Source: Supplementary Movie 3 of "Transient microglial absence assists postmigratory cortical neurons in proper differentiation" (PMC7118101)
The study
The authors film microglia, the resident macrophages of the brain, in the wall of the embryonic mouse cortex, in cultured slices and in living embryos. They ask how these cells are distributed and move at mid-embryonic stages, and how they affect young neurons.

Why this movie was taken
It belongs to the setting up of an in utero two-photon imaging method, used to check behaviour seen in slices. The mother is anaesthetised, and the embryo stays in the uterus, held gently in a device with low-melting agarose under a coverslip. The embryo is an E15 CX3CR1-GFP mouse, untreated; GFP (green) marks microglia, and this line also labels perivascular macrophages. The single panel is about 250 µm below the cranial surface, a depth the authors assign to the subventricular zone (SVZ). One image every 30 s for 90 min; the clock shows h:min:s. Scale bar 30 µm. Whether each frame is a single plane is not stated.

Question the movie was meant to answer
How do the GFP-labelled cells behave over 90 min in the living embryo, and how steady is the field of view?

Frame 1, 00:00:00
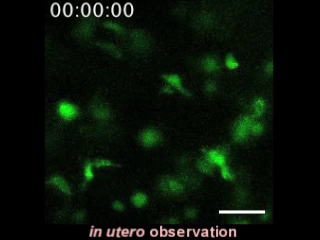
The GFP-labelled macrophages here sit in the deep wall of an E15 cortex still inside the uterus, so placental circulation, vessels and meninges should remain connected, unlike in a slice. In the SVZ they live among intermediate progenitors, radial glial fibres and young neurons, all unlabelled and filling the dark space. Microglia are known to descend from yolk-sac progenitors, enter the brain before mid-gestation, and move by extending actin-driven processes and pulling the soma along. GFP made from the Cx3cr1 locus fills the cytoplasm, so it reports cell shape but not activation.

About twenty cells occupy a field roughly 150 µm wide, and they are immature in form, without the fine branching of adult microglia. Some are compact and round, about 10–15 µm across, like the bright cell in the close-up. Others are elongated or bent with one to three short, thick processes, a shape compatible with migration. Dim, blurred cells probably lie above or below focus, so their roundness is less certain. Elongated cells could include perivascular macrophages, since vessels are unmarked.

One frame cannot show movement. The test is whether individual cells change shape and place independently, which would be locomotion, or all shift together, which would be tissue drift.

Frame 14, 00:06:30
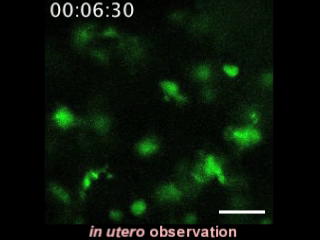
The embryo's cortex shifts as a block while individual microglia remodel within it. Cells across the field, round and elongated alike, move about 5–6 µm in nearly the same direction, mostly in the first three minutes and then more slowly. This is tissue drift, probably the embryo or uterus settling in its holder, and no soma clearly outruns it.

Shape changes that differ between neighbours are better evidence of activity. The bent cell's smooth process becomes jagged, kinked and shorter, while its soma keeps its place among its neighbours. The small branched cell in the upper middle of the field extends a side process by about two minutes, then draws it back to a stub. Such cycles fit local actin assembly and contraction, as in microglia sampling their surroundings. The lobed group rounds up, then spreads sideways and brightens, suggesting one or more cells reshaping, although tissue moving through focus could contribute. Meanwhile, the small round cell near the bent one barely changes shape, so remodelling is uneven across the population.

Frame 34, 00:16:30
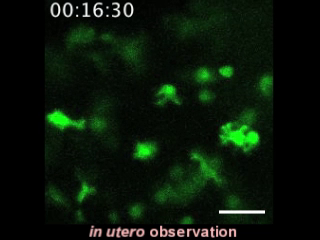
Microglia here rebuild their protrusions within minutes while their bodies mostly stay put; residual drift is now only about 2–3 µm. In the lobed group, a blunt extension at about 11:30 gives way to several short projections, then to curved lobes with dark gaps beside a round body. Such ruffles and cups suggest actin-driven sampling or engulfment, but no cargo is labelled and two touching cells could look similar.

The large cell near the field's left edge elongates and sends a thick process toward its dim neighbour. The bent cell's brightest part moves about 3–4 µm further than nearby cells, mostly by 13:00, while a tail lengthens at its opposite end; its long side arm disappears only afterwards, blurring as it goes. That could be early soma translocation, or cytoplasm redistributing within a thin cell.

The large branched cell below the lobed group thins to an oblique strand, but it also dims as several rounded cells brighten, so a small shift in depth probably contributes. The smaller branched cell above them opens into two legs. Most compact cells remain comparatively quiet.

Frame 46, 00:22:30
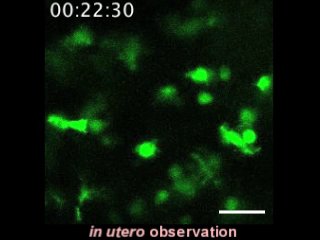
The large microglia near the left edge fills the thick process it had sent toward its dim neighbour. By 22:30 about half of its labelled area lies there, and its broadest part is about 13–15 µm ahead of the old body, against that neighbour, while the rear keeps its place and stays almost as thick. Nearby cells drift only about 2 µm, so this is the cell's own extension, probably with cytoplasm flowing forward. The nucleus is unlabelled and two overlapping cells remain possible, so body translocation is not shown; rear detachment would be needed.

The lobed group now looks more like two touching cells. One body stays smooth and round, while its partner withdraws its branched ruffles around 18:30, then lengthens alongside the round body and sends a process past it. This fits contact or crawling better than a closing phagocytic cup, though engulfment isn't excluded.

Several round cells sharpen and brighten while the two-legged cell and the oblique strand below the touching pair fade. Such opposite changes suggest continued axial drift, so their apparent process loss is not secure evidence of retraction.

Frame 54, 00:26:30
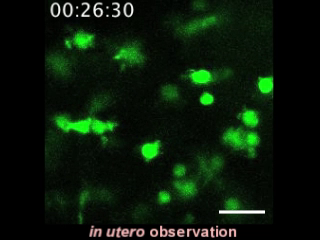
The elongated microglia near the left edge may be starting to bring up its rear. Its trailing end advances about 5 µm, against roughly 1–2 µm of drift in nearby round cells, while its broad front hardly outruns that drift. This fits rear contraction following the earlier forward flow of cytoplasm, although partial defocus of the rear weakens the case and release is not proven. The neighbour ahead brightens and a jagged process appears on its far side. A narrow waist still separates the two bodies, so contact is likelier than fusion, and either cell could own that process.

The cell at the right edge sends out pointed processes by 23:00–24:00, then withdraws them to small corners by 26:00 while its body stays bright. That is a probing cycle of about three minutes in a rounded cell, so compact form does not mean inactivity.

The touching pair blurs as the cell above it sharpens. Continuing axial drift probably explains much of this, so the lost outline of the elongated partner is not firm evidence of rounding or separation.

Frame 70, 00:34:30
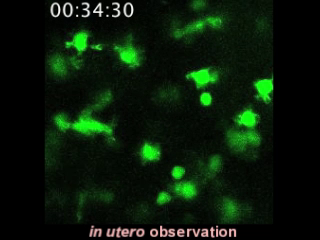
The microglia keep probing without travelling: their processes turn over in minutes while their bodies mostly hold position, with lateral drift now under about 2 µm.

The apparent migration near the left edge stalls. The rear lobe rounds up and, from about 30:30, joins the body only by a thin neck, yet it does not advance, and the front gains little ground. This weakens my reading of rear contraction: the lobe may be a tethered trailing part or a separate cell. The bodies ahead of it stay notched until 33:00, then blend into one spindle, more likely from overlap or reshaping than fusion.

A stellate cell above the left-edge group extends a downward process at 29:00, shortens it, and regrows one by 32:00. On its flank a fine process comes and goes from about 29:30; by 34:30 its forked tip lies about 10 µm from the soma, toward a brightening neighbour. The link is probably out of focus, and contact isn't shown. Rounded cells toward the right edge also sprout points, whereas the small round cell stays smooth. Such selective changes favour local actin remodelling over focus drift alone.

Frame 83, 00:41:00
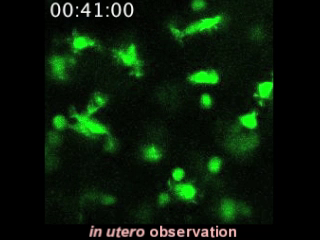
The microglia keep redirecting their protrusions from almost stationary bodies; round cells across the field drift together by only about 1.5 µm. Near the left edge, the former rear lobe rounds into a smooth sphere, its link to the spindle thinning to a faint strand. It stays put rather than following, so it now looks more like a separate cell, and my earlier reading of rear contraction is probably wrong.

The spindle itself turns oblique and grows jagged projections from its upper end. The stellate cell's forked tip fades by 38:00; a process on its other flank grows and then withdraws, and by 41:00 a new one points back toward the neighbour. That neighbour pushes out a side lobe, then by 39:00 a stalked, bulb-tipped process about 12 µm long, which thickens and shortens. This sequence suggests actin-driven sampling of several directions, without shown contact.

Two bright rounded cells toward the right smooth into a bar and a wedge. Because they remain bright, process retraction is likelier than defocus; the long cell's sharpening could still be axial drift.

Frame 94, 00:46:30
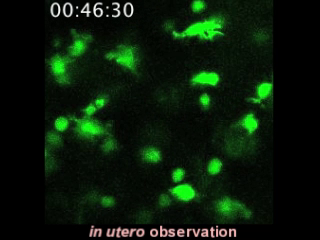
The microglia concentrate their probing on particular faces while their bodies hold place; round cells drift about 1–2 µm together. The long oblique cell is clearest: fine teeth on one end become a comb of fingers by 43:00, merge into a longer pointed process by 45:30, then fan out again. Because it stays sharp and bright, this is probably local actin assembly and retraction, not drift through focus.

The right-edge cell similarly sends out several points at 43:00, then keeps one thin process as its body rounds. The stellate cell's neighbour withdraws its stalked process and sends another toward the stellate cell, briefly at 42:00 and again as a blunter one by 45:30.

The branched arm above the spindle compacts by 43:00 into two small lobes, the outer one intermittently ringing a dark centre. That could be a phagocytic cup, vacuole or curled ruffle; no cargo is labelled. The spindle itself blurs, so its lost projections are not secure evidence of retraction.

At 42:30 cells low in the field jump about 3–4 µm together while those higher up barely move, and all are back 30 seconds later: a brief tissue movement, not locomotion.

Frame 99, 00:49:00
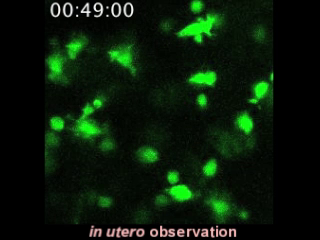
The microglia keep cycling their protrusions, most rapidly on the long oblique cell. Its comb of fingers spreads, then resolves into two thick lower processes by 47:30. One bends and broadens at its tip by 48:00, and both shrink to a point and a stub by 49:00. The opposite tail also shortens by a few micrometres, so actin-based retraction now seems to outweigh extension. The right-edge cell's thin process likewise shortens into a small knob, and the rounded cell below it smooths.

The arm above the spindle shows a strand toward the spindle's body by 48:00, so its lobes may belong to the spindle; a haze just beyond the outer lobe leaves open that they belong to a second cell at another depth. The outer lobe, about 5 µm across, rings a dark centre from about 48:00, compatible with a vacuole or cup, though uptake is unproven. The lower-right cell's process loses its visible shaft, leaving a rounded spot; whether it broke or left focus is unclear.

The whole field drifts about 2–3 µm, mostly in the last 30 seconds, with no clear independent migration.

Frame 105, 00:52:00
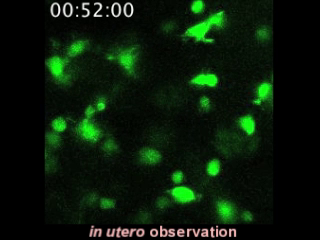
The long oblique microglia switches from net retraction back to extension, redistributing its protrusions around a body that stays in place. Its lower stub bends under the cell by 50:00, briefly hooking around a dark notch beside the neighbouring point, then flattens into a thin, sideways foot by 52:00. The hook resembles an open cup, but nothing is seen enclosed. Meanwhile, the tail frays into fine, curved filaments and its thick part shortens, while a thicker arm at the opposite end sharpens and reaches about 5 µm further by 51:30. Opposite changes at the two ends suggest locally controlled actin assembly and retraction, perhaps with early polarisation, although part of the arm may be coming into focus.

The outer lobe above the spindle keeps its dark centre until about 51:30, so the ring lasts minutes rather than flickering; it fits a vacuole or a stalled cup, still without visible cargo. The bar-shaped cell barely changes, and the right-edge cell keeps its knob. The small cell below the bar dims and the stellate cell blurs, probably through axial drift. Most bodies drift about 1.5–3 µm together; the lower-right cell shifts slightly more as it becomes compact, too little to establish migration.

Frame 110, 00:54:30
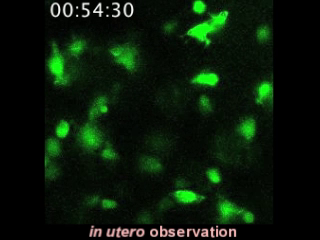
The microglia keep redirecting their protrusions, then a sudden tissue movement interrupts the view. The long oblique cell swings its sideways foot downward by 53:00 and collapses it into a short forked hook by 54:00, while its opposite arm grows small teeth and a ruffled edge. The large cell at the left edge, above the spindle, sends up a tapered process by 53:00 and lengthens into a slim form. Both changes precede the jolt, so local actin remodelling is likely.

The lower-right cell becomes angular by 53:30, and a thin strand spans to the rounded spot beside it by 54:00. This favours an out-of-focus process over breakage, although a new process touching a separate cell is possible.

In the last 30 seconds, cells midway down the field shift together by about 3–5 µm, those at top and bottom much less, and several dim. This is not migration: maternal breathing, or movement of the embryo or uterus during scanning, probably displaced the tissue, partly in depth. The spindle's blurring and its lost dark-centred lobe are therefore not secure biology.

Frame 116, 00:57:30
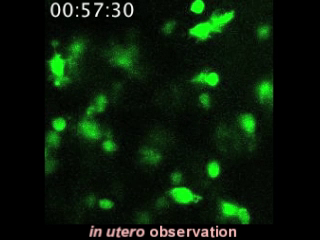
The tissue jolt proves brief, and the microglia resume remodelling around bodies that stay in place. By 55:00 the displaced cells midway down the field have moved back about 4–5 µm, to within a few tenths of a micrometre of where they lay before, and several brighten again. That fits tissue recoil after a transient movement; positions then hold within about 1–2 µm.

The long oblique cell withdraws its forked hook by about 56:00 while the opposite arm loses its ruffled edge and becomes a straight, pointed process, reaching some 4 µm further. This again fits retraction on one side and actin-driven extension on another. The tapered process of the large cell at the left edge thins to a thread ending in a faint knob above a shorter, spiky body.

The ringed lobe above the spindle is visible again at 56:00, so its loss during the jolt was defocus. The haze beyond it then sharpens into a rounded body by 57:30 as the ring fades, more likely a second cell coming into focus than growth of the arm.

In the lower-right pair, the strand becomes a thick bridge by 57:00 and the lobes end about 3 µm closer. Cytoplasm flowing along a process of one cell is likely, but two touching cells remain possible. The right-edge cell blurs, so its lost knob is not secure retraction.

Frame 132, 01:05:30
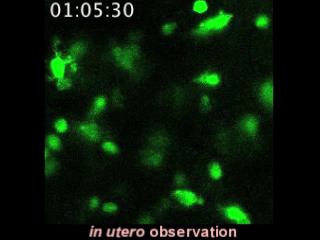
Some microglia now shift cell mass into protrusions they had already built, rather than only cycling the protrusions. In the lower-right pair, the bright body moves about 5 µm into the neighbouring lobe while nearby cells drift about 1.5–3 µm; the notch fills, leaving a tapered rear by 01:05:30. This favours one cell squeezing its body into a leading process, probably by actomyosin contraction, although overlap of two cells remains possible.

The long oblique cell's broadest part likewise moves about 10 µm into its pointed arm. The tip itself reaches about 5 µm further by 59:00, curls at 01:01:30 and draws back by 01:03:30, so it ends with no gain. The old end dims, so defocus may exaggerate the body shift; the centre of the bright signal moves only about 5 µm. The round cell near the upper-right corner brightens and moves about 6 µm against the general drift, mostly after 01:01:30, a candidate for independent locomotion.

The large left-edge cell instead keeps its body still and extends fine, branched, knob-tipped processes, consistent with sampling. Above the spindle, the lobes are replaced by one oval body with a dim stalk while the spindle fades, probably a deeper or shallower cell entering focus. The touching pair blends into a wedge, which does not establish fusion.

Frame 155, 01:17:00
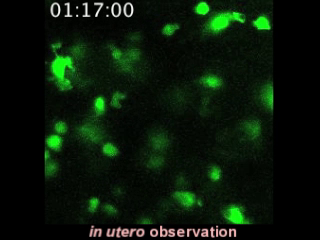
The long oblique microglia continues to polarise: its body rounds up as its dim rear shortens, while the front sends out a narrow process that advances fairly steadily until about 01:15:00. The tip gains about 8 µm beyond tissue drift, hooks, and by 01:17:00 broadens around a dark centre, compatible with a curled ruffle or cup. Extension at the front with rear withdrawal fits actin-driven leading-process growth, but the body hardly outruns drift, and the fading rear may be partly defocused.

The upper-right round cell ahead of it becomes angular and brighter, yet moves only with the field, so the locomotion I suggested did not continue. The lower-right cell shortens and broadens without visible advance, though its front meets the image border. From about 01:12:30 its rear flank carries a thin loop around a dark centre, another possible cup, vacuole or curled ruffle. The large left-edge cell thickens a side branch into a curved arm around an unlabelled notch; engulfment is possible, but no cargo is visible.

At 01:13:00 several cells in the lower half stretch obliquely together by about 3–5 µm and are back 30 seconds later, indicating tissue motion during scanning. Otherwise the field drifts only about 1–2 µm.

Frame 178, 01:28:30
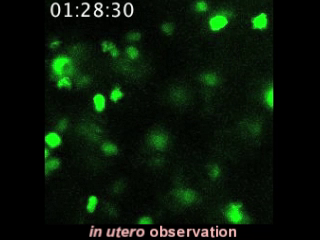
The long oblique microglia abandons its polarised form: its hooked front process shortens from about 01:19:00 and is only a faint stub by 01:24:30, while the bright body rounds up without advancing. This reverses the leading-process growth I described, so that growth was probing and not the start of migration. Actin-based retraction is likely because the body stays sharp, but a faint haze where the process lay means some of it may have left focus.

The small C-shaped cell near the left-hand oval cell sprouts short points by 01:23:00, then gathers into a compact, spiky body by 01:26:30. Its oval neighbour brightens too, while many cells elsewhere dim, so axial drift or tilt contributes.

The large left-edge cell keeps its curved arm around the notch until about 01:26:30, but dim signal fills the notch gradually from about 01:20:00, while the arm is still open, and goes on rising as the cell blurs. Out-of-focus parts of this or another cell explain that best; it doesn't show cup closure or uptake.

Lateral drift is only about 1–2 µm, with no clear independent migration.

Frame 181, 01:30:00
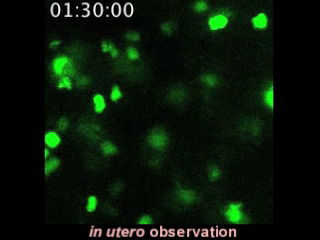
The microglia end the recording still reshaping their surfaces from stationary bodies. The small spiky cell beside the oval one draws in its side points and gathers them into a single blunt taper, mostly between 01:29:00 and 01:29:30. Its centre barely moves and it stays bright, so local actin remodelling is likelier than defocus. The oval cell lengthens slightly and gains a shallow waist, while the far upper-right cell smooths some of its points. The ruffled lobe under the large left-edge cell, probably part of that cell, keeps a thin arch around a dim spot, which could be a curled ruffle or cup. The notch above keeps its dim fill, still without evidence of uptake.

Bodies hold within about 1 µm here. Sideways, the field has been steady apart from slow drift and brief jolts, good enough to follow a cell for tens of minutes. In depth it has not: most cells sharp at the start have blurred away in place and others have replaced them. Process turnover over minutes was common, but no cell showed convincing sustained migration; this doesn't exclude slower travel or movement in depth.

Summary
In the SVZ of an E15 cortex in utero, GFP-labelled macrophages, mostly presumed microglia, repeatedly reshaped while their bodies largely held place. Extension and withdrawal took minutes, probably through actin assembly and actomyosin contraction, and likely let the cells sample unlabelled progenitors and neurons around them.

The cells near the left edge looked like one elongating, perhaps migrating body at 22:30–26:30, but by 41:00–49:00 the supposed rear was a separate-looking sphere. The long oblique cell grew fingers by 43:00, reduced them by 49:00 and built a pointed arm by 57:30. It shifted mass into that arm by 01:05:30, extended a narrow process by 01:15:00, then rounded up by 01:24:30. The lower-right body entered a neighbouring lobe by 01:05:30 without further visible advance. Some compact cells sprouted points; others stayed smooth.

The tissue settled by about 5–6 µm in the first 6:30, then drifted slowly. It stepped about 2 µm at 49:00, and was distorted by 3–5 µm for a single image at 42:30, 54:30 and 01:13:00.

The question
Partly answered. Frames from 26:30 to 01:30:00 clearly show different remodelling in neighbouring cells, from 49:00 to 57:30 most plainly, in the long oblique and left-edge cells. I saw short shifts of cell mass but no convincing sustained migration. Such travel can be seen in utero: in the companion movie of the cortical plate, projected through depth, one cell body moves about 50 µm in 90 min while two neighbours stay within about 10 µm.

Lateral steadiness is good over minutes: bodies often held within 1–3 µm per interval, and cells recovered position after the jolts. Over 90 minutes, drift adds up to about 12 µm, most of it early. Depth is much less steady. Once sideways drift is removed, images 10 minutes apart still match closely, those 45 minutes apart only partly, and the first and last hardly at all, because cells blur out in place while others sharpen. No cell can be followed in focus throughout. Slow migration, movement in depth, and microglia versus perivascular macrophages remain unresolved.

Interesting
1. The long oblique cell polarised and then collapsed (49:00–01:24:30). This could be an aborted migration decision or directional sampling. I am fairly sure of the shape cycle, less of its purpose. Fast z-stacks with a microglial F-actin reporter, with Arp2/3 or ROCK inhibition in slices, would test it.

2. Smooth, round cells sat beside vigorously remodelling ones under the same conditions. They might differ in identity, cell-cycle stage or local signals. The difference is moderately certain, because defocus can hide fine processes. Vessel labelling, followed by P2RY12, CD206 and phospho-histone H3 staining of the same cells, would separate these.

3. Some processes curled around dark centres (about 45:30–51:30 above the spindle; about 01:12:30–01:17:00 on the lower-right cell; about 01:17:00–01:26:30 at the left-edge cell). They could be phagocytic cups, macropinocytic ruffles or vacuoles; the shapes are visible but uptake is not. The lobe above the spindle may belong to another cell, because an oval body sharpened just beyond it by 01:05:30. The left-edge notch filled with dim signal while still open, which defocus can explain. Labelling neighbouring cells or exposed phosphatidylserine, adding fluorescent dextran, and checking for a lysosomal signal inside the macrophage would distinguish them.

